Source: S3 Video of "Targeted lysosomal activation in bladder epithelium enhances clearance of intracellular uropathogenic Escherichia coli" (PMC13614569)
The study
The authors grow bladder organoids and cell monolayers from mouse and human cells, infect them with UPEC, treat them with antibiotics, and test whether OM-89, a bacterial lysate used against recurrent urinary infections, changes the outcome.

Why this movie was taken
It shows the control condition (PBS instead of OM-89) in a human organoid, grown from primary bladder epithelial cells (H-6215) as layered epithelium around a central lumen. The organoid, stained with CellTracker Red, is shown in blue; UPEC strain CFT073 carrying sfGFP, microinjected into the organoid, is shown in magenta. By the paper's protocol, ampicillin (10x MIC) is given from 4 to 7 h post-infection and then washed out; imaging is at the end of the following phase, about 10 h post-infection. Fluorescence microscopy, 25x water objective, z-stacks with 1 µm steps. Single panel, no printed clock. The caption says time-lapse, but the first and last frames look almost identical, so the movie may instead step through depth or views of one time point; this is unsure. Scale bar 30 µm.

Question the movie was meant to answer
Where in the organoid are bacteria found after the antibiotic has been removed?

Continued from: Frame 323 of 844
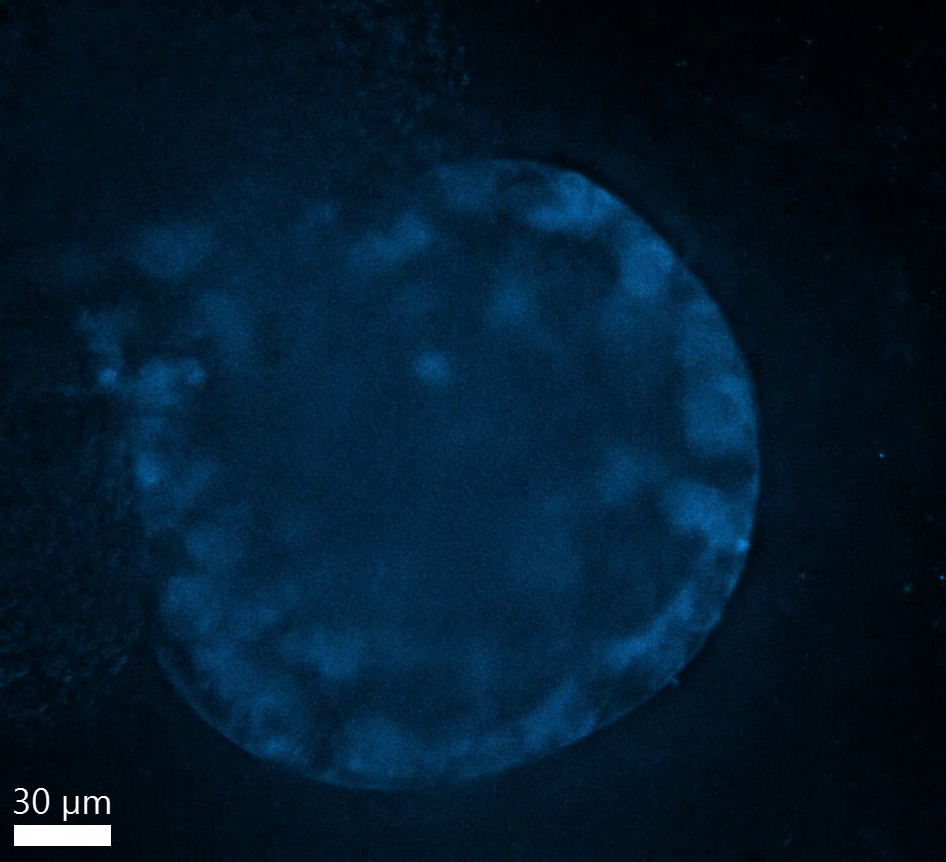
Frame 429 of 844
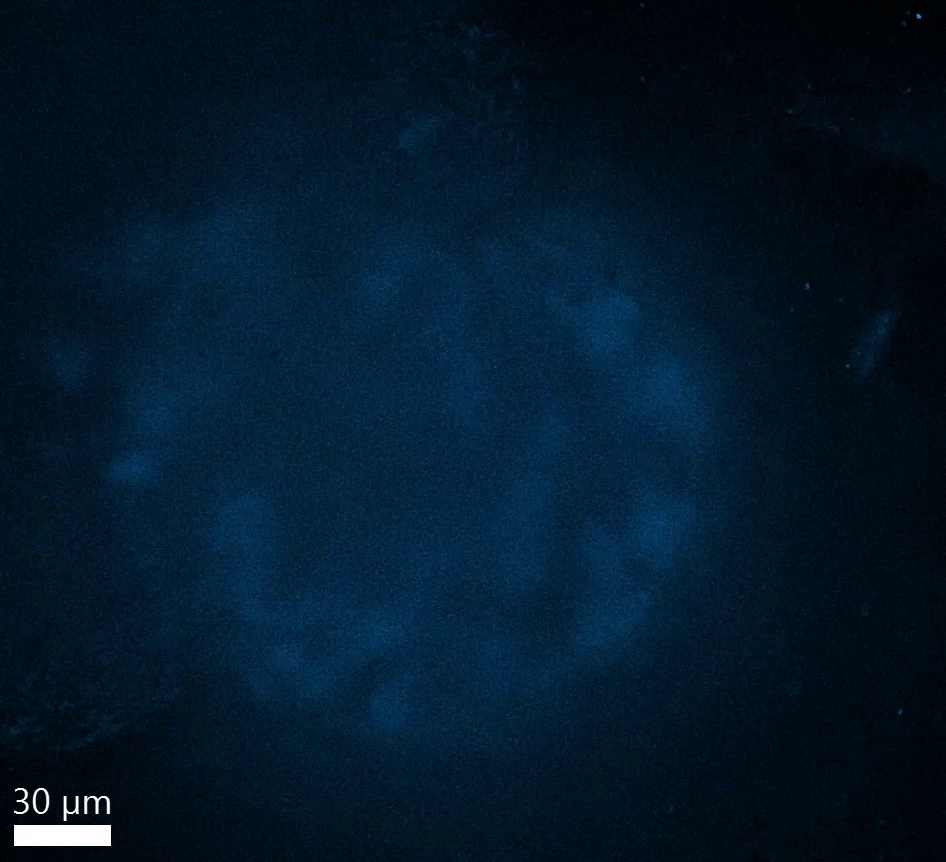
The epithelium still rings an open lumen here, now blurred and dim, with no visible UPEC in the wall, lumen or surrounding matrix. Its outer edge, sharp until about frame 358, draws inward by roughly 15–20 µm on the side where the smaller organoid lay. No sheet of cells seen face-on fills the centre, so these sections probably stop short of the far cap, which I placed too near in the last note. With even stained cells losing their outlines, the absence of sfGFP is weak evidence that this region is uninfected.

As the ring recedes, some projecting cells on the opposite side stay in view, one about 20–30 µm outside the nearest wall cells. That favours a separate contacting cell group or an outgrowth over a simple wall breach. On the former smaller organoid's side, a thin, faint body about 20–25 µm long also appears in the matrix, perhaps a stray cell.

The luminal body fades by frame 376, probably leaving the section. This is near the movie's midpoint; if depth now reverses, the same bacterial clusters should return in reverse order.

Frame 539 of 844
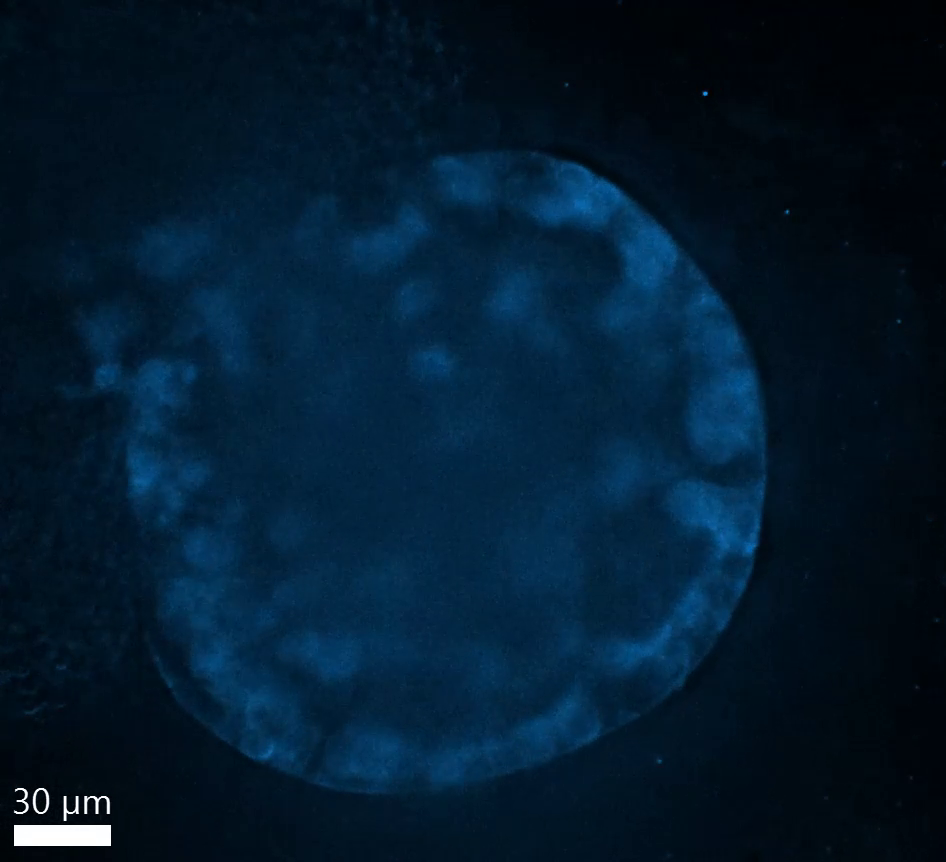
The epithelium has not regrown; the movie is stepping back toward the organoid's equator, as the last note anticipated. Structures return in reverse order: the faint matrix body fades, the outer edge sharpens and moves outward by roughly 18 µm, and from about frame 502 the luminal body reappears clearly at its former place, still without sfGFP. Real growth or swelling would not reverse the earlier sequence so closely. Even the fine image noise and single bright specks recur, so the same sections are almost certainly being shown backward rather than imaged again. The match is therefore not independent evidence that the tissue stayed stable.

Lobed cells again line a wide lumen, with an unstained cleft between two of them and a thin stained rim at the base, perhaps flattened basal cells. On the side opposite the former smaller organoid, one rounded cell bears a thin process about 12 µm long into the matrix, favouring an outgrowth or stray contacting cell.

No UPEC are visible even as cell outlines recover, as on the outward pass; these being the same sections, this adds no new support for a patchy distribution. Any sfGFP clusters that return would not indicate regrowth after ampicillin.

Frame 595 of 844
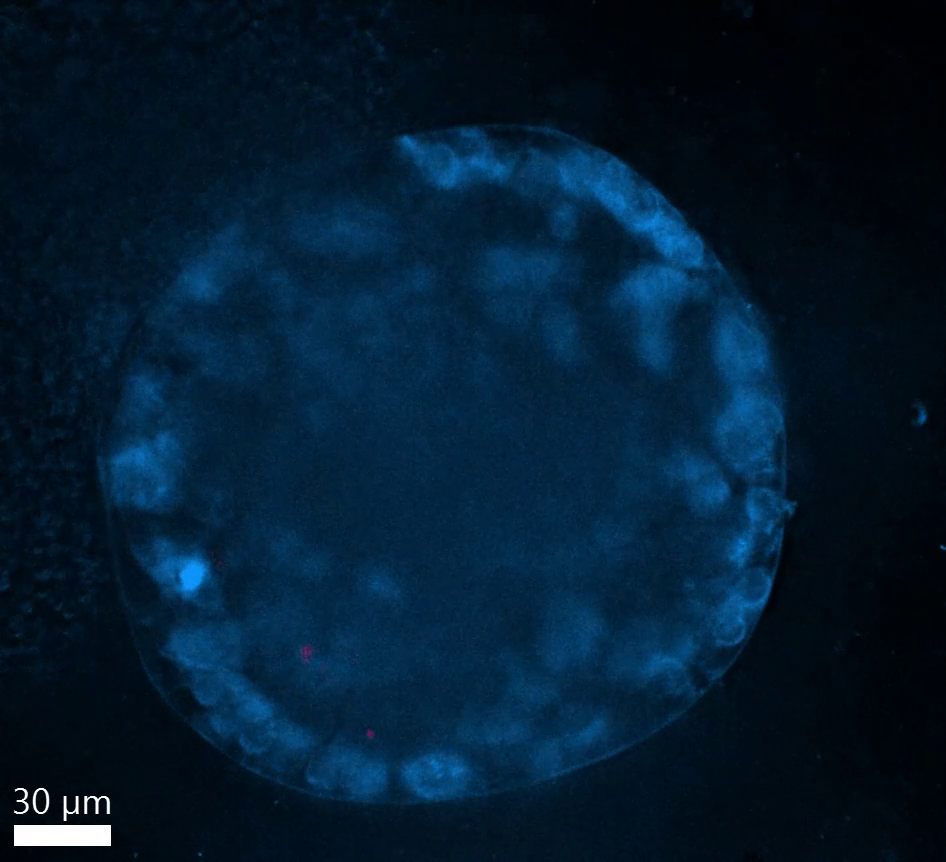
UPEC reappear along the lumen-facing side of the epithelium exactly where they were lost, confirming that these sections retrace depth rather than follow regrowth. No sfGFP is evident until the last frames. Then one focus about 4 µm across returns roughly 32 µm inside the outer boundary, with a smaller one about 18 µm in, matching the earlier pair. The smaller focus sits just luminal to a row of rounded cells, so bacteria on or beside the lining fit at least as well as my earlier suggestion of a position between layers.

The strongly stained body also brightens late in its old place, with a barely visible sfGFP speck luminal to it, too far away to implicate infection of that body. The organoid widens from about 198 to 213 µm as the projecting cells disappear and a smooth basal outline returns. On one side, a thin stained rim stands clear of the cell bodies, perhaps flattened basal cells. Elsewhere, the sharply outlined cells still carry no visible UPEC.

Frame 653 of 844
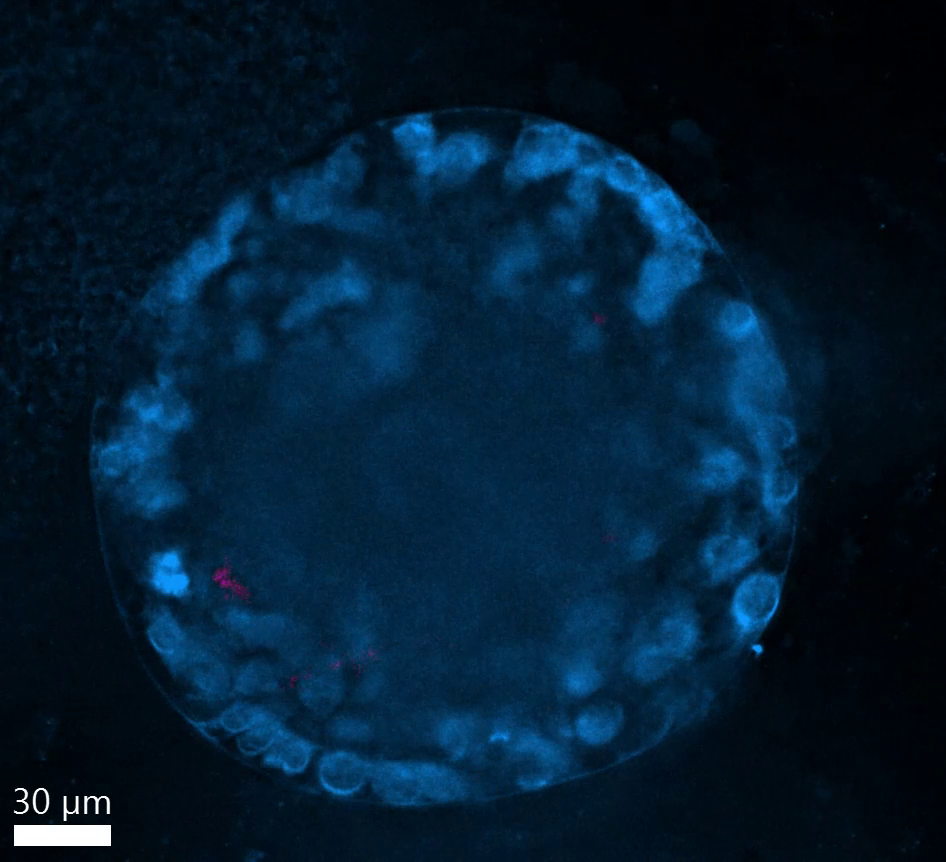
The surviving UPEC occupy separate patches at the luminal margin of the epithelium, now re-entered at successive depths. The lower pair of foci becomes a broken line over faintly stained cells, then dims as a ragged cluster about 15 µm long builds beside the strongly stained body. Both patches are visible together midway, and the order reverses their earlier disappearance while the organoid widens to about 218 µm, so this is neither migration nor regrowth.

The cluster lies about 38 µm inside the outer boundary, separated from that body by an unstained gap. No stained cell clearly encloses it, which favours bacteria on the surface or in a recess, though a poorly labelled host cell remains possible. Late on, a 4 µm focus appears beside a faint cell near the upper wall's lobed projection, with a barely visible speck opposite.

The strongly stained body regains its lobed form without sfGFP. Rounded wall cells with stained rims and paler interiors, perhaps nuclei or vacuoles, likewise show no bacteria.

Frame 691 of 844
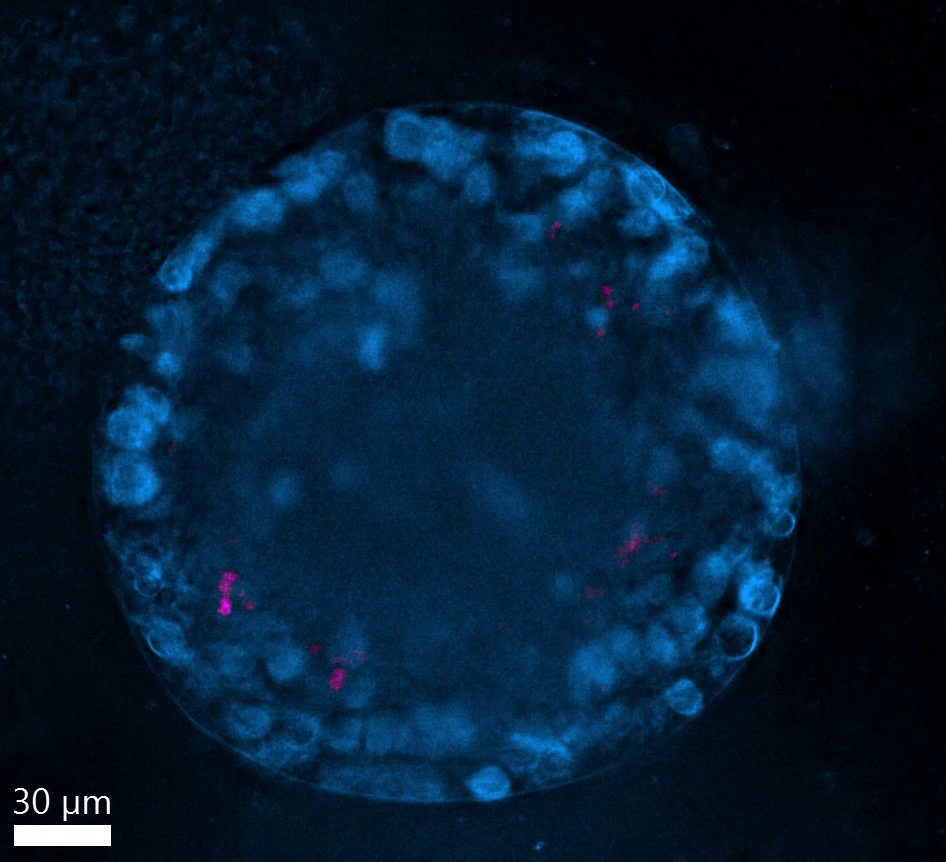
Near its equator, this epithelium holds UPEC in at least four separate patches around the lumen. The ragged cluster tightens into a column about 13 µm long, and the lower broken line into a focus about 6–7 µm long. Both match their earlier forms in reverse order while organoid width stays near 218 µm, so this is depth, not bacteria aggregating. A looser group brightens on the smaller organoid's side, and foci appear at the upper wall; others just beneath its lobed cells come and go within a few sections. The groups border the wall cells with the central lumen almost clear, fitting surface niches or poorly labelled host cells.

The strongly stained body gives way to a mottled cell at the same place. They may be parts of one damaged cell or two stacked cells, but neither shows sfGFP.

A bright core returns within the pale luminal mass, and faint rounded bodies appear deeper in the lumen. None carries visible bacteria, so shed material still gives no evidence of removing them.

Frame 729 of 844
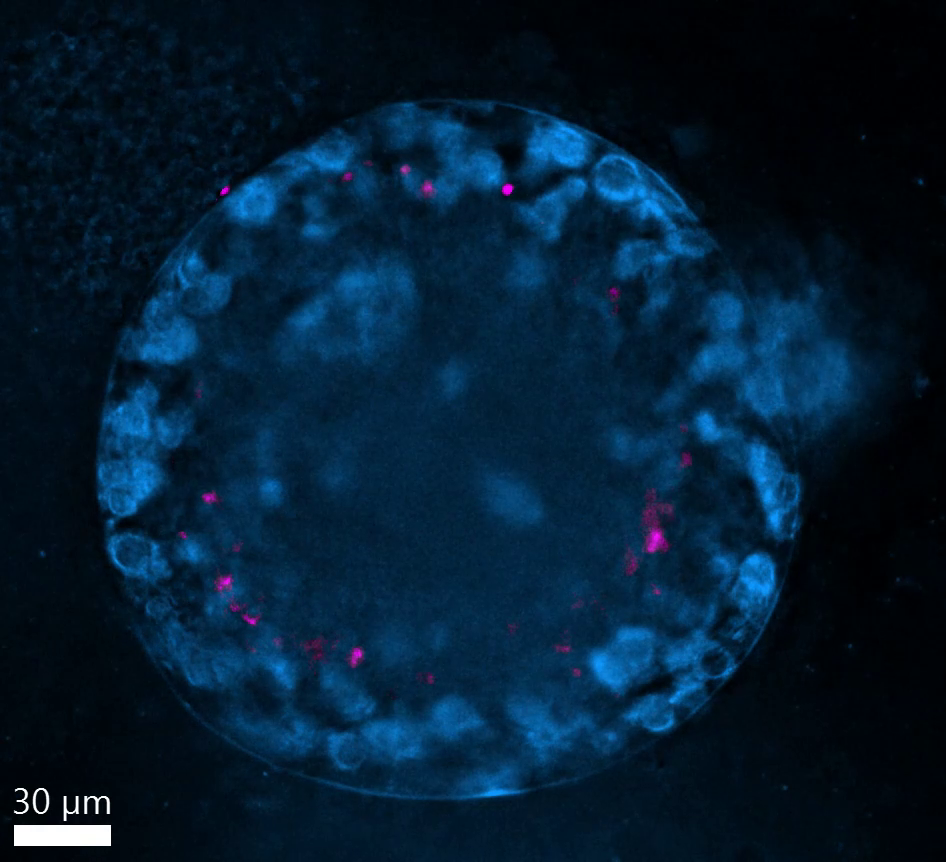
UPEC line much of the lower lumen margin as a broken arc, so the separate patches seen near the equator look like parts of a wider, discontinuous population. The compact column loosens into a chain running toward the speckled patch, while the group facing the smaller organoid becomes a ragged streak about 25 µm long with a strong core. Much of this arc lies 30–40 µm inside the outer boundary, among poorly stained spaces, fitting bacteria on the surface or in recesses, or in weakly labelled cells.

Upper-wall foci return mainly after frame 710: a compact one about 3–4 µm across beside an unstained gap, another overlapping a rounded cell, and the one at the basal boundary. They match the outward pass as the smaller organoid's blurred cells re-emerge, so they show depth, not spread across the wall.

The luminal mass now appears as a separate oval about 40 µm long, making an inward bulge less likely and a shed large cell or cell clump likelier. It still lacks visible sfGFP.

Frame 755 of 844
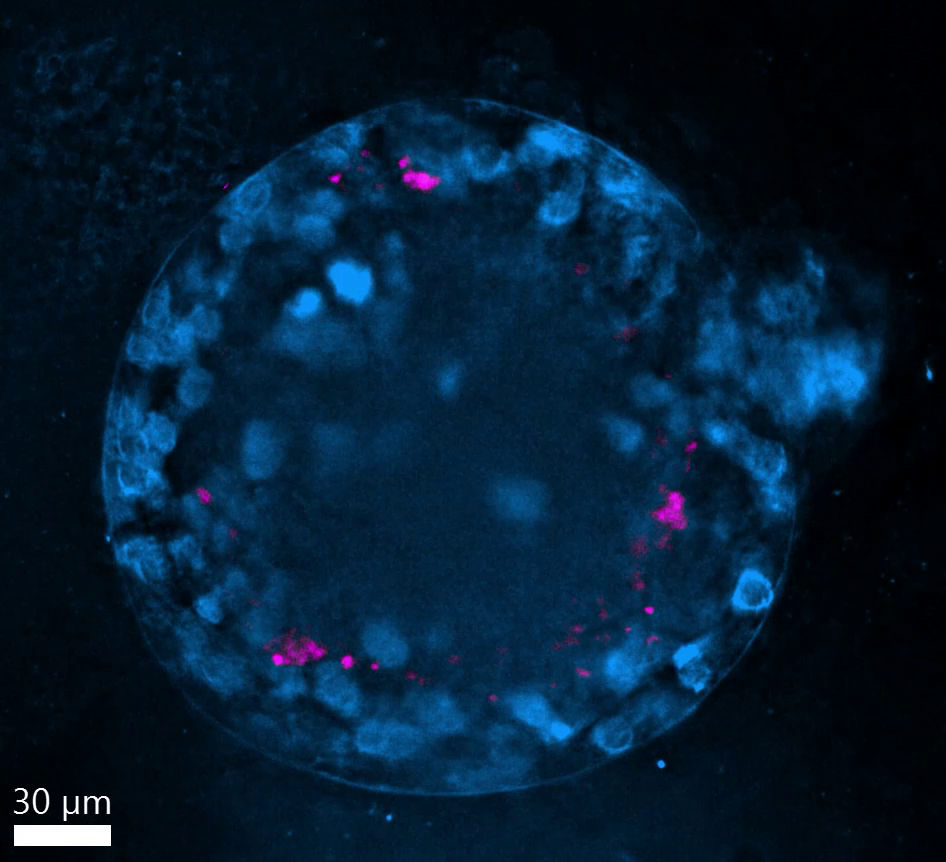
UPEC are packed into three dense groups along the inner margin of the epithelium in this section. The upper-wall focus broadens into a lobed cluster about 11 µm long, beside faintly stained cells. The lower speckled patch becomes a dense, grainy group about 17 µm long, and the ragged streak facing the smaller organoid tightens to about 12 µm. Finer foci link the last two as a broken arc. No stained rim clearly encloses any group, so recesses or the cell surface remain as likely as intracellular communities.

This does not show regrowth: the basal-boundary focus and the compact upper-wall focus fade as the others gain signal, and cells of the smaller organoid sharpen, fitting continued return through depth.

Two strongly stained bodies, about 10 and 13 µm across, reappear with the pale luminal mass, mostly after frame 738. This favours a shed clump containing compact, perhaps dying cells, though parts of one large cell remain possible. They still lack visible sfGFP.

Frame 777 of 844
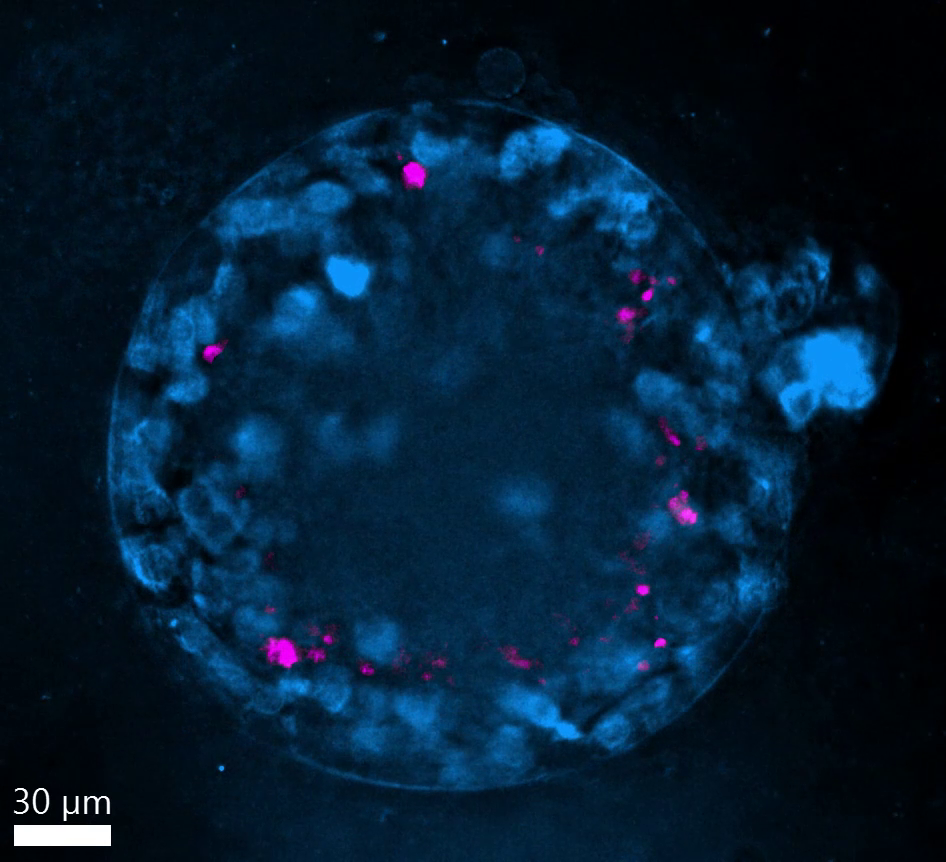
UPEC form groups with dense cores and looser fringes in the tissue. As the section continues back through depth, the grainy lower patch resolves into a compact core about 10 µm across with scattered foci beside it, and the upper-wall cluster narrows from about 11 to 7 µm. These look like different levels of the same groups, so their tightening is not bacterial multiplication or aggregation.

Beside the smaller organoid, two dim smudges give way, mostly after frame 766, to a loose group spanning about 20 µm. Its foci run from the lumen margin into the wall, the outermost about 15 µm inside the outer boundary, which fits bacteria in clefts between cells as well as inside them. On the opposite side, a focus about 5 µm across brightens in an unstained gap next to wall cells.

The smaller organoid's cells sharpen around a strongly stained mass, still without visible sfGFP, so there is no sign that infection crossed into it. The smaller luminal body fades again, also without bacteria.

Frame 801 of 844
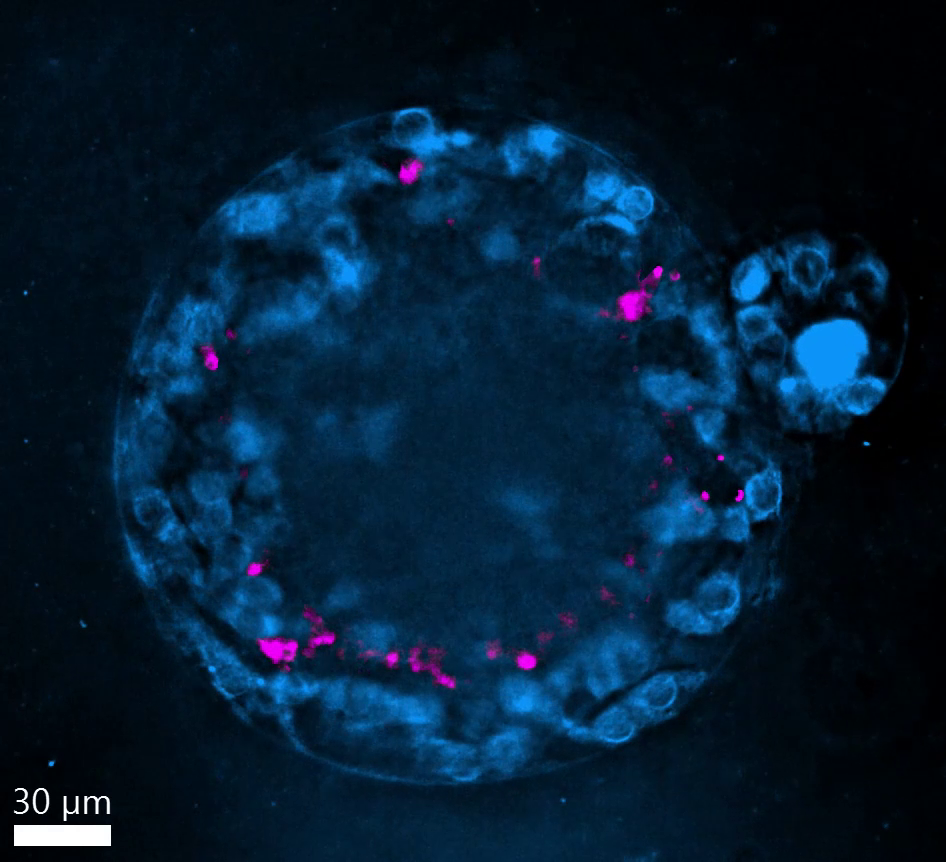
UPEC again occupy a pocket deep within the epithelium, and that pocket may share a niche with the cell-overlapping cluster. As the section moves back through depth, the lobed cluster dims over its CellTracker-stained cell. Three small foci then appear around the unstained pocket beside it, clearly only by frame 797. The nearest lies about 7 µm from the cluster's former centre. The outermost sits against a rimmed wall cell but outside its stained rim, fitting bacteria lining a gap or side lumen, though a large vacuole in a poorly stained cell remains possible.

Near the smaller organoid, the loose group resolves into a dense core about 9 µm across, with a chain running outward between cells. Along the lower lumen margin, patches join into the broken band seen early on. These are returning forms, so neither shows regrowth.

The smaller organoid's rimmed cells now sharply surround a rounded, strongly stained mass about 23 µm across, perhaps compacted dead cells. Even in focus, they show no sfGFP, strengthening the view that infection stayed within the larger organoid.

